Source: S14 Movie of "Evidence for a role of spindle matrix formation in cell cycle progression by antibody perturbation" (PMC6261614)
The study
The authors film fluorescently tagged cell cycle proteins in living syncytial Drosophila embryos, where many nuclei share one cytoplasm. They compare untreated embryos with embryos injected with colchicine (which depolymerises microtubules) or with an antibody against Chromator, a nuclear protein that is part of the proposed spindle matrix.

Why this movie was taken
It is the anti-Chromator condition for Polo, a cell cycle kinase. The embryo expresses Polo-GFP (green, the only channel; there is no separate DNA, microtubule or nuclear envelope marker). About 100-200 pl of Chromator antibody mAb 6H11 (1 µg/µl) was injected at interphase, before nuclear envelope breakdown of the first mitosis. Filming starts just before chromosome condensation of the following mitosis begins. Single panel, confocal timelapse, 63x objective, covering 15 min 0 s.6 s apart (calculated, not stated). No clock or scale bar is visible in the first and last frames.

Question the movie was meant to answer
Where is Polo-GFP in and around the nuclei after anti-Chromator injection, and does its distribution change over time?

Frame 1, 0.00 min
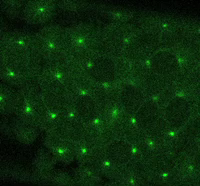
The embryo is a syncytium: its nuclei share one cytoplasm and divide almost together, each normally accompanied by two centrosomes that will organise the spindle poles. Polo kinase helps drive this cycle. From other work, it loads onto centrosomes to promote their maturation, reaches kinetochores as chromosomes condense, and later occupies the spindle and the midzone. In fly embryos the nuclear envelope opens mainly near the poles at mitotic entry, and the proposed spindle matrix, which includes Chromator, is thought to help hold spindle and regulatory proteins in the nuclear region. The antibody tests whether Polo still reaches its usual sites when Chromator is disturbed.

At the moment the nuclei look interphase-like or on the verge of prophase. Polo-GFP is concentrated in compact centrosomal spots, several sitting on opposite sides of a nucleus, so many centrosome pairs have already separated. The clearest nuclei are round and darker than the cytoplasm, suggesting that their envelopes still exclude most Polo, and no kinetochore-like dots appear inside. Faint Polo-GFP outlines some nuclei, probably at the envelope or in the cytoplasm just outside it. Weak halos around some centrosomes may be Polo on pericentriolar material or astral microtubules. Centrosomal recruitment therefore persists after injection, although without a control here I cannot judge whether its level is normal.

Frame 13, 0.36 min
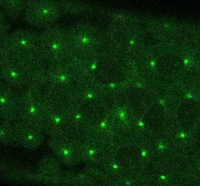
The nuclei have not visibly advanced toward mitosis in these roughly 20 seconds. Polo-GFP stays concentrated at the centrosomes, and the nuclei that can be made out remain darker than the cytoplasm with no kinetochore-like dots, so their envelopes probably still keep most Polo out. One nucleus keeps a faint Polo-GFP line along its edge between its two centrosomes, which supports a signal at, or just outside, an intact envelope.

Several centrosome pairs shift together across the field while keeping nearly the same spacing and orientation. This suggests that nuclei and their attached centrosomes are carried along by the shared cytoplasm, or by movement of the whole embryo, rather than centrosomes still separating. A few centrosomes brighten while others fade, most likely because they cross the focal plane, so I would not read this as Polo being recruited or lost.

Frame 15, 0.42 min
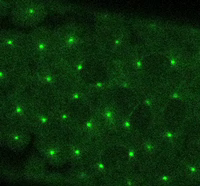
The nuclei are still at the same stage over these few seconds, interphase-like or at the verge of prophase. Polo-GFP remains concentrated at separated centrosome pairs, and the clearest nuclei stay darker than the cytoplasm, without kinetochore-like dots. A second nucleus now shows a faint Polo-GFP arc running between its two centrosomes, alongside the line still visible on the first. This supports a perinuclear pool, at the envelope or on microtubules just outside it. The arc is close to the noise, so it probably reflects better focus rather than new recruitment.

The embryo jumps sideways: most centrosomes, the dark nuclei and the embryo's edge move together almost at once and then stop, while centrosome spacing is kept. Centrosomes at the bottom hardly move, probably because the scan reached them after the jump. For this shift, repositioning of the whole embryo fits better than the cytoplasmic flow I suggested earlier.

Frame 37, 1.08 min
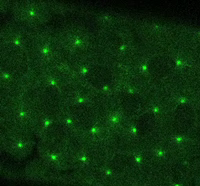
The nuclei remain interphase-like or at the verge of prophase. Their interiors still exclude much of the Polo-GFP and show no kinetochore-like dots, so there is no sign yet of envelope opening. Centrosomes keep their Polo and stay a nearly constant distance apart across each nucleus, suggesting that pair separation is largely complete.

The perinuclear pool comes in and out of view. One nucleus briefly shows a nearly complete thin Polo-GFP outline that then fades, which favours an envelope-associated layer. On another, the line along the nuclear edge meets a centrosome before fading, so microtubules hugging the envelope remain possible. Loss of focus probably explains both disappearances better than Polo release.

Nuclei and centrosomes drift slowly in the same general direction, but unequally: a centrosome in the separate bulge of cytoplasm near the embryo's edge barely moves, while those deeper in the field travel farther. Unlike the earlier jump, this suggests cytoplasmic or cortical flow contributes, besides any whole-embryo movement.

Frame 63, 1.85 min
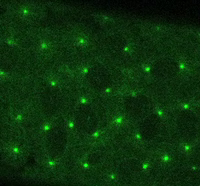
The nuclei still appear to be before envelope opening. The interiors of the clearest ones remain dark and well bounded, so they continue to exclude Polo-GFP. The nucleus bordered by three centrosomes has a faint speck inside that keeps roughly the same place from about 1.6 min, so it is probably a real nuclear site rather than noise. A single speck dimmer than the cytoplasm is still far from a set of loaded kinetochores. Polo persists at the centrosomes, with no sustained rise across the population.

Several nuclei now show broader, clearer dark profiles. Pre-mitotic swelling could contribute, but the focal plane cutting nearer their middles explains this at least as well. Centrosomes across some nuclei move slightly farther apart, while another pair keeps its spacing. The whole field of centrosomes spreads by about 5% in both directions at the same time, so flow could account for much of this and late separation is not needed to explain it.

Nuclei and centrosomes spread through the shared cytoplasm: those on one side of the field move away from those on the other. This diverging movement cannot be simple embryo drift and supports cytoplasmic or cortical flow, probably actomyosin-driven, though no marker here tests that.

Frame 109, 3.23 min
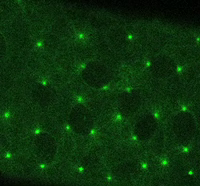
The nuclei are still before envelope opening, and the barrier to Polo looks intact. By the end several are rounder, darker and sharply bounded, with separated centrosomes lying against their edges and no set of kinetochore-like dots. The speck in the three-centrosome nucleus stays with it through the whole interval, always toward the same side, reaching about 1.3 times the surrounding nuclear level. It is therefore a real internal Polo site, but it stays dimmer than the cytoplasm and does not multiply, so I do not read it as ordinary kinetochore loading.

One nucleus goes from an elongated to a rounder profile, but it blurs midway before returning. Changing focus or tilt is therefore as likely as real rounding or swelling. Faint Polo-GFP rims again border some nuclei, and short rays surround a few centrosomes, probably Polo on pericentriolar material or along astral microtubules.

Centrosome spacing across the clearest nuclei stays nearly constant, which gives no support to late separation. Nuclei and centrosomes on one side keep travelling outward while those opposite move much less, so cytoplasmic or cortical flow continues to spread them without visible cell cycle progress.

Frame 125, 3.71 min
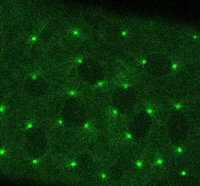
The nuclei are still before envelope opening: their interiors keep excluding Polo-GFP, and no set of kinetochore-like dots has appeared. The internal speck of the three-centrosome nucleus stays in place and only weakens toward the end, so a focus change explains its fading better than loss of Polo.

Several nuclei now look narrower and more oval, with their long axis running between their two centrosomes, most clearly one near the right side that began almost round. Its centrosomes end slightly farther apart, while most other pairs keep their spacing. Microtubules from the centrosomes may be pulling on or squeezing the envelope along the future spindle axis, but a tilt or a change in focal plane could produce the same profile, and nothing here shows microtubules directly.

Centrosomes keep their Polo, with no consistent rise. A faint Polo-GFP streak extends from one centrosome, perhaps along astral microtubules or a nuclear edge seen obliquely. Nuclei and centrosomes now drift mostly in one direction, though unequally, so the diverging flow is less evident than before.

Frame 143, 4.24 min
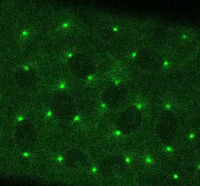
The nuclei still keep Polo-GFP out, so their envelopes are probably closed and mitotic entry is not yet visible. Their interiors stay dark apart from faint internal patches: the one in the three-centrosome nucleus is now barely visible, while a nucleus coming into focus near the lower edge has its own, toward one side. Centrosomal Polo shows no lasting change.

Around 4.1 min many centrosomes blur and dim while neighbouring nuclei look sharper, and most recover within seconds. A brief focal shift explains this better than Polo leaving and returning, and suggests that these centrosomes lie at a different depth from the widest part of their nuclei, probably nearer the surface, as is known for syncytial fly embryos.

One of the narrowed nuclei becomes round again while another stays oval between its centrosomes, which weakens my idea of general squeezing along the future spindle axis. Beside one centrosome, a diffuse, faintly fibrous Polo-GFP patch persists and travels with it, perhaps Polo on astral microtubules.

Nuclei and centrosomes move unequally while the embryo's edge barely shifts, so cytoplasmic or cortical flow continues to carry them.

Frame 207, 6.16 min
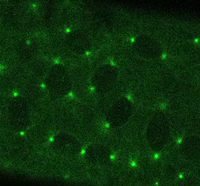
The nuclei still hold Polo-GFP out: their interiors stay dark through this whole interval, several are now sharply bounded with thin Polo-GFP rims, and no set of kinetochore-like dots has formed. The faint internal Polo-GFP site recurs in the three-centrosome nucleus, and the lower nucleus keeps a small cluster of specks, so such a site is not confined to one nucleus. Envelope opening has not visibly begun.

The centrosomes of some nuclei end farther apart, clearly across the oval nucleus near the right side and across a central one, while others keep their spacing and one pair along the lower edge draws closer. Microtubule motors may still be pushing some pairs apart, but flow and tilting nuclei would also change the apparent distance. Several centrosomes carry fan-like Polo-GFP halos, probably pericentriolar or astral Polo, with defocus contributing. The fibrous patch beside one centrosome has faded, so it was transient or has left the focal plane.

One nucleus stays bordered by three centrosomes, the third perhaps belonging to a neighbour at another depth.

Flow now carries nuclei more than one nuclear diameter along the embryo and turns their whole array by about 9 degrees, much more than the embryo's edge, so the cytoplasm swirls as well as streams. Two equal backward steps near 5.75 min move everything at once and are repositioning of the field, not flow.

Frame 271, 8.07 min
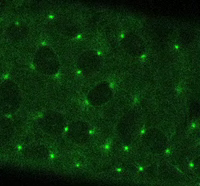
The nuclei remain before visible envelope opening after about eight minutes of filming: their interiors still exclude Polo-GFP apart from faint specks in a few nuclei, while centrosomes keep theirs. That is long for a syncytial cycle, but this movie alone cannot attribute the wait to the antibody.

From one lower centrosome, a Polo-GFP band curves along the nuclear edge around 6.5-6.8 min, then fades. Its continuity with the centrosome suggests Polo on microtubules hugging the envelope, though a tangentially cut envelope could look similar. A separate thin line near the embryo's lower edge persists from about 7.4 min, perhaps a microtubule bundle or membrane fold.

At 6.33 min the whole image, embryo edges included, shrinks by about 8% in a single step, so the magnification was lowered. Most of the apparent approach between paired centrosomes is this change and says little about centrosome forces. The central oval nucleus also becomes rounder, perhaps by tilting. The three centrosomes around one nucleus travel with it, making my suggestion that one belongs to a neighbour less likely.

Deeper nuclei outpace the embryo's edge, so flow still carries them and turns their array. After the magnification step it compresses their spacing by about 4% along the embryo, so spreading has given way to convergence.

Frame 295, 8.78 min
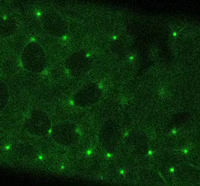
The nuclei are still before visible envelope opening: their interiors keep excluding Polo-GFP. Two of them, the three-centrosome nucleus and a lower one, hold a faint internal Polo-GFP speck, far short of a set of kinetochores. The nucleus with three centrosomes stays sharply bounded as it tapers slightly toward one of them. Faint Polo-GFP follows its edge and meets these centrosomes, again fitting Polo at the envelope or on microtubules just outside it.

Some centrosomes lose their compact spot for a diffuse patch while neighbours stay sharp, most likely because tilting or flow carries them out of focus. Near the embryo's upper edge a centrosome fades just as the cytoplasm around it darkens. Losing both together suggests that the surface locally leaves the focal plane, or that yolk moves in, rather than Polo release.

Spacing within most pairs changes little. Nuclei and centrosomes drift steadily together, with those upstream moving somewhat farther, so the flow keeps converging along the embryo. The thin line near the lower edge travels with nearby centrosomes, so it belongs to the moving cytoplasm or cortex.

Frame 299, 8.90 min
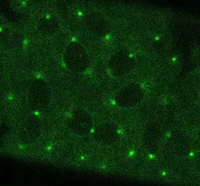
The nuclei remain before visible envelope opening, with interiors still excluding Polo-GFP and centrosomes keeping theirs. The internal specks stay in both nuclei that showed them, including the one with three centrosomes, and travel with the nuclei while the field jumps. They are therefore inside the nuclei and not noise. Clustered centromeres or another nuclear body could hold this Polo, but it is too weak and sparse to call kinetochore loading.

The embryo shifts by nearly equal steps over about 7 seconds, then stops. Centrosomes, nuclei and the embryo's edge move together, with pair spacing and orientation kept, so repositioning of the whole field explains this far better than cytoplasmic flow. Newly visible nuclei, one oval between two centrosomes, also exclude Polo, suggesting that these neighbours share the same stage. One diffuse centrosome becomes more compact, probably through focus rather than recruitment.

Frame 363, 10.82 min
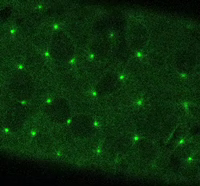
The nuclei still appear to be before envelope opening, although the evidence is becoming less clear. Their profiles lose contrast and several narrow while many centrosomal Polo-GFP spots become more compact. A focal plane moving nearer the centrosomes explains both best, but some Polo leaking into nuclei cannot be excluded. No set of kinetochore-like dots forms. The internal speck stays visible in the lower nucleus until about 10.4 min and dims as focus becomes shallower, and the three-centrosome nucleus keeps its own, so these sites persist rather than flicker.

The three centrosomes around one nucleus keep their arrangement as they travel, so they probably all belong to it, perhaps after faulty duplication or separation. Near 10.5 min a Polo-GFP arc borders a lower nucleus and meets its centrosome before fading, again fitting envelope or perinuclear microtubule Polo.

Nuclei and centrosomes outpace the embryo's edge, those upstream moving farthest, so flow keeps compressing their spacing along the embryo, by about 6% here. The earlier thin line left the view when the field was repositioned; a different one, beside other centrosomes, sharpens from about 9.4 min and is carried along. Its straightness favours a microtubule bundle slightly over a membrane fold.

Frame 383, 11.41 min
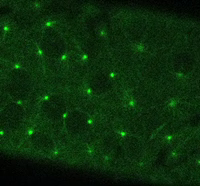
The nuclei still exclude Polo-GFP, and what stands out now is its fibrous pool outside them. Fine Polo-GFP lines extend from several centrosomes. From about 11.2 min, one centrosome of the three-centrosome nucleus has a line running away into the cytoplasm, and by the end lines project from both its sides. At a lower nucleus, a thin rim sharpens and joins its centrosome, from which a strand follows the nuclear edge. Lines leading both along and away from nuclei suggest that at least some of this Polo lies on microtubules, rather than only in the envelope. Better focus could reveal them without new assembly.

This lower nucleus is again dark and well bounded, without kinetochore-like dots, which weakens the Polo leakage I considered earlier.

The thin line near the lower edge broadens and seems to split into strands, as a fraying microtubule bundle might, though a fold remains possible. Upstream centrosomes travel several times farther than those downstream, so converging flow continues.

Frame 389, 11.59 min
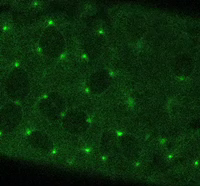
The nuclei are still before visible envelope opening, now on better evidence: for a few seconds around 11.45 min the focal plane passes deeper, through their middles, where nearly all are round, dark and sharply bounded, many with thin Polo-GFP rims. Their interiors hold no set of kinetochore-like dots, although one nucleus near the upper edge keeps a single faint speck for two frames, too little to call loading. The fading and narrowing that made me consider Polo leakage at 10.82 min was therefore most likely focus.

As the nuclei sharpen, most centrosomes blur into diffuse patches, while those near the lower edge become crisp. By 11.53 min focus is shallower and this reverses, so centrosomes do sit nearer the surface than nuclear middles, and the curved cortex places edge nuclei deeper. Polo is neither released nor recruited here.

The three-centrosome nucleus stays a single round profile at depth, and its neighbour has its own two centrosomes, supporting a true extra centrosome.

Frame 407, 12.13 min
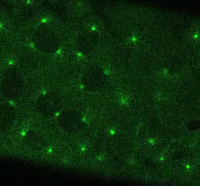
The nuclei still hold Polo-GFP out and remain before visible envelope opening. Interior nuclei look smaller and paler until 11.95 min while their centrosomes sharpen and those along the lower edge fade. By 12.04 min both patterns reverse, so focus explains these swings, not Polo recruitment or release.

The perinuclear pool is clearer at the three-centrosome nucleus: from about 11.86 min a thin Polo-GFP arc joins its two lower centrosomes along the nuclear edge and persists through the focus change. Together with a strand running outward from the left one, this fits microtubules following the envelope, although envelope-bound Polo could contribute. Fine rays leave other centrosomes too.

One lower nucleus shows a faint central speck at 11.59 min and again at 12.04-12.13 min, when focus is deep. It is the same nucleus that held a speck around 8-10 min, so a persistent nuclear site that comes in and out of focus is likely, but one speck is not kinetochore loading.

Upstream centrosomes mostly travel farther than those downstream while the embryo's edge barely moves, so converging flow continues.

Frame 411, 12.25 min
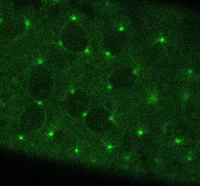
The nuclei are still before visible envelope opening. The newly visible nuclei also exclude Polo-GFP, hold no kinetochore-like dots and have centrosomes at their edges, so these neighbours appear to share the same stage. The central speck in one lower nucleus is only just visible, though it still moves with its nucleus as the field jumps, which fits a weak real site near the limit of focus.

Perinuclear Polo is clearest at one of these newcomers, where a thin rim nearly encloses the nucleus. A strand from an upper newcomer's centrosome follows the nuclear edge, and the outward strand at the three-centrosome nucleus persists. Together they still fit Polo on microtubules along and away from envelopes, with an envelope-bound share possible.

The embryo moves in two abrupt, almost equal steps that carry centrosomes, nuclei and the embryo's edge together and largely keep pair spacing, so it was probably repositioned. The second step falls mid-scan, so the brief streak beside a lower centrosome at 12.22 min is motion smear, not a microtubule bundle.

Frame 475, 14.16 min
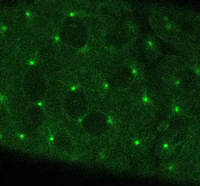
The nuclei are still before visible envelope opening: well-focused ones remain dark and bounded by faint Polo-GFP rims. The internal Polo-GFP site is now clearer: in one lower nucleus it stays through almost the whole interval, another holds one near 13.2-13.8 min, and it returns in the three-centrosome nucleus toward the end. Each is one small body, still dimmer than the cytoplasm, so nothing resembling a set of loaded kinetochores has formed.

What changes is the cytoplasm near the upper embryo edge. From about 12.9 min a dark zone spreads there and becomes a cleft separating a rounded cytoplasmic lobe with its own Polo spots; by 14.16 min it extends toward the lower edge. The centrosome beside it blurs, then resharpens in a small island of cytoplasm, so it has not lost its Polo. The cortex is probably buckling or retracting locally, or yolk is entering, as nuclei and centrosomes on this side move inward faster than the others.

The thin line opens into a small loop from about 13.5 min, so I now favour a membrane fold or vesicle over a microtubule bundle. Fine strands still leave centrosomes, fitting Polo on astral microtubules.

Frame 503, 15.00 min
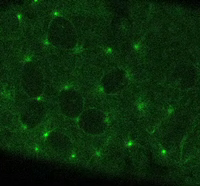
The nuclei reach the end of the movie still before visible envelope opening. From 14.58 min focus is deeper: several nuclei become sharply bounded, dark and thinly rimmed with Polo-GFP, while many interior centrosomes blur and new ones appear along the lower edge. A central nucleus and the three-centrosome nucleus both keep their internal Polo-GFP body to the end. This is a real nuclear site, but one small body is not a set of loaded kinetochores.

The cleft near the upper edge narrows and the lobe's Polo spots fade into continuous cytoplasm, so the cleft was probably a shallow surface furrow. The small loop becomes a thin strand reaching toward a centrosome, making my membrane reading less secure; a microtubule bundle is possible again.

Over 15 minutes Polo stays at centrosomes and around nuclei, without nuclear filling or visible kinetochore or spindle loading. From other work, active Polo is imported into nuclei before the envelope opens (PMC5700101), so its exclusion shows that this import step has not visibly occurred, besides suggesting a closed envelope. In the study's untreated Polo-GFP embryo (S12 movie), by contrast, nuclei fill to about twice the cytoplasmic level within roughly two minutes. The difference fits blocked or delayed mitotic entry after anti-Chromator injection, but without a control-antibody embryo or a DNA marker this movie cannot establish the cause.

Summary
In this syncytium, nuclei and their centrosomes share one cytoplasm. Polo normally loads onto centrosomes, enters nuclei before the envelope opens (PMC5700101), then marks kinetochores and the spindle. Here that sequence does not visibly advance. At 0.00 min Polo-GFP marks centrosomes, many already separated across a nucleus, while nuclear interiors look darker than the cytoplasm. By 3.23 min several nuclei are sharply bounded, and well-focused ones still hold only about 0.5-0.7 of the cytoplasmic level at 8.07 and 15.00 min, so their envelopes probably stay closed and Polo import has not visibly started. Faint rims come and go, becoming clearer around the three-centrosome nucleus from about 7.5 min and around two lower nuclei by about 13 min. Apparent changes in nuclear size and centrosomal Polo mostly follow focus, as near 4.1 and 11.45 min. The cytoplasm stays mobile: nuclei spread until about 3 min, then stream along the embryo while their array turns, by about 9 degrees from 4.24 to 6.16 min, and converge after about 6 min. Abrupt jumps are repositioning of the field, and the 8% shrinkage at 6.33 min is a magnification change. A furrow opens near the embryo's upper edge after about 12.9 min and partly closes.

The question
After anti-Chromator injection, Polo-GFP sits at centrosomes, with faint halos, and more weakly along nuclear edges and strands. Nuclear interiors exclude most of it, apart from one small, faint body in several nuclei. This distribution shows no sustained change over 15 min beyond slightly clearer rims; no kinetochore-like set, spindle or midzone pool appears (0.00, 3.23, 8.07, 11.59, 15.00 min). In the study's untreated embryo (S12 movie), nuclei go from about cytoplasmic level to twice it within roughly two minutes, followed by kinetochore and spindle Polo. The movie answers clearly where Polo is and that it is largely static. It fits arrested or delayed mitotic entry. In the companion movie with the same antibody (S8), chromosomes compact without separating, so condensation may also occur here, unseen. Without a control antibody, DNA marker or envelope marker in this embryo, it cannot show that anti-Chromator caused the arrest or whether Polo levels are normal.

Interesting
1. Several nuclei carry a small internal Polo body that travels with the nucleus for minutes (1.6-3.7, 8-10, 12.4-15.00 min). I am confident it is real in at least two nuclei, not of its identity: clustered centromeres on compacted chromosomes, or another nuclear body. Imaging a centromere marker with H2Av would test it.

2. Centrosome number looks irregular. One nucleus is bordered by three centrosomes from 0.00 to 15.00 min, while two lower neighbours seem to share one from about 4 min. Earlier mitotic failure could explain this, or detachment, which reduced Polo activity promotes in other embryos (PMC3154958). I am fairly sure of the three, less of the sharing, because partners may lie out of focus. Z-stacks with centriole and DNA markers would test it.

3. Perinuclear Polo forms rims and strands meeting centrosomes (11.41, 15.00 min). From other work, Map205 holds Polo on microtubules in interphase and Cdk phosphorylation releases it (PMC11682627), so these strands may mean low Cdk1 activity outside nuclei. I am moderately sure that microtubules contribute, less of the Cdk1 link. Tubulin and lamin co-imaging, colchicine and a Cdk1 reporter would separate these.

